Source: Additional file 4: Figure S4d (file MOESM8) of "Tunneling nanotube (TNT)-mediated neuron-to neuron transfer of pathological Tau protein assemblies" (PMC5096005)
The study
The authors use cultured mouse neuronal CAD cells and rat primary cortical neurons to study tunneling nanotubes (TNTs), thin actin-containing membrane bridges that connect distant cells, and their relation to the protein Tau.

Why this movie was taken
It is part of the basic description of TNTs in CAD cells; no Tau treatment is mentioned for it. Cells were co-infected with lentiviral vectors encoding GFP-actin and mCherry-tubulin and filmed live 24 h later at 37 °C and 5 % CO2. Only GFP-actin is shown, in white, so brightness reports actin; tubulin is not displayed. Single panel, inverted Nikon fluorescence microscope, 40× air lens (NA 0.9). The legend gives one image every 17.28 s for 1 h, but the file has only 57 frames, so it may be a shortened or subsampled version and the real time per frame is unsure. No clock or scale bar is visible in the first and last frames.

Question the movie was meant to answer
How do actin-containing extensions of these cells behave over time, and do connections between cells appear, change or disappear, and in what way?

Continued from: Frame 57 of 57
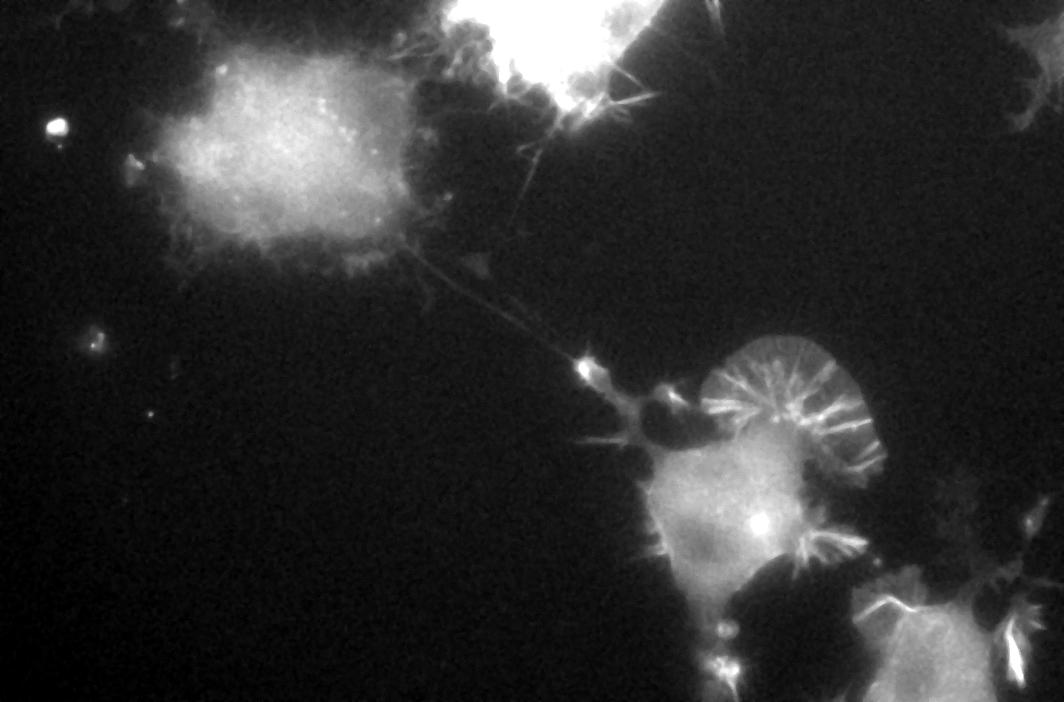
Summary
CAD cells explore their surroundings with two interconvertible actin structures: flat lamellae, probably driven by branched networks, and bundled filopodia, some of which touch neighbours. Times are frames; the movie spans about 16 min at 17.28 s per frame, or 1 h if subsampled.

The central cell begins with a ribbed lamella on one flank, a candidate bridge to the very bright cell, which parts by frame 4, and a much fainter beaded strand to a node beside the upper-left cell. Its lamella splits by frame 14, then reduces to stalks and rods by frame 28. Actin gathers in an upper-pole hub around frame 31, while a new lamella grows on the opposite flank from frame 30, meets another sheet at frames 38–39, separates at frame 43 and is broad by frame 57. The two upper cells gain a link by about frame 6 and lose it at frames 25–26; the link toward the lower-right cells disappears over frames 34–40. Meanwhile a filopodium from the upper pole nears the upper-left cell by frame 40, is at its edge by frame 47 and remains through frame 57, beside the faint strand.

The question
Partly answered. Actin extensions constantly lengthen, pivot, fold and retract, and most contacts are short-lived. Connections are lost by parting near mid-span (frames 1–7), where overlapping, then independent halves suggest two filopodia in contact, or by fading (about frames 21–26 and 34–40), where rupture, release and defocus look alike. New connections form by filopodial extension in two clear cases. The very bright cell's filopodium touches the upper-left cell around frame 6 and holds for about 20 frames. The central cell's filopodium is still free at frame 34, nears that cell at frame 40 and is a strand at its edge in frames 47–57, flexing at 50–52 without loss. These cell bodies do not touch and part during the movie, unlike the paper's "kiss-and-run" companion movie. The faint strand to the node is an exception to the rapid turnover: it is there at the start, is partly hidden by filopodia around frames 23–34, and is seen on the same course at the end. How it formed is unknown, and it could be a retraction fibre. GFP-actin alone cannot show open-endedness or suspension above the substrate, so none is a proven TNT.

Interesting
1. The central cell moves its lamellar activity to the opposite flank, while its original flank keeps only short spikes (frames 14, 34, 57). This could be a polarity switch, perhaps biased by tension from the anchored pole. The switch is clear; the cause is a guess. Test with Rac activity reporters while cutting the strand by laser.

2. The lasting strand descends from a lamella: an upper lobe narrows to a stalk, its tuft sharpens into filopodia at frames 29–34, and one prong lengthens to the upper-left cell, with a hub gathering at its base. In CAD cells, inhibiting Arp2/3 raises the number of TNT-connected cells (PMC6341166) and active Rac1 lowers it (PMC5180355), so local loss of branched assembly may favour bridges. The older strand alongside might also guide growth. Confidence is moderate, from one example. Test with Arp2/3 and fascin reporters, local Rac photoactivation, and laser removal of the older strand.

3. A compact actin spot stays within the central cell body throughout, while protrusions turn over around it. It could be centrosomal actin, a ventral adhesion or a GFP-actin aggregate. Persistence is clear, identity unknown. Test with the existing tubulin channel, z-stacks and photobleaching, and check endogenous actin with phalloidin.

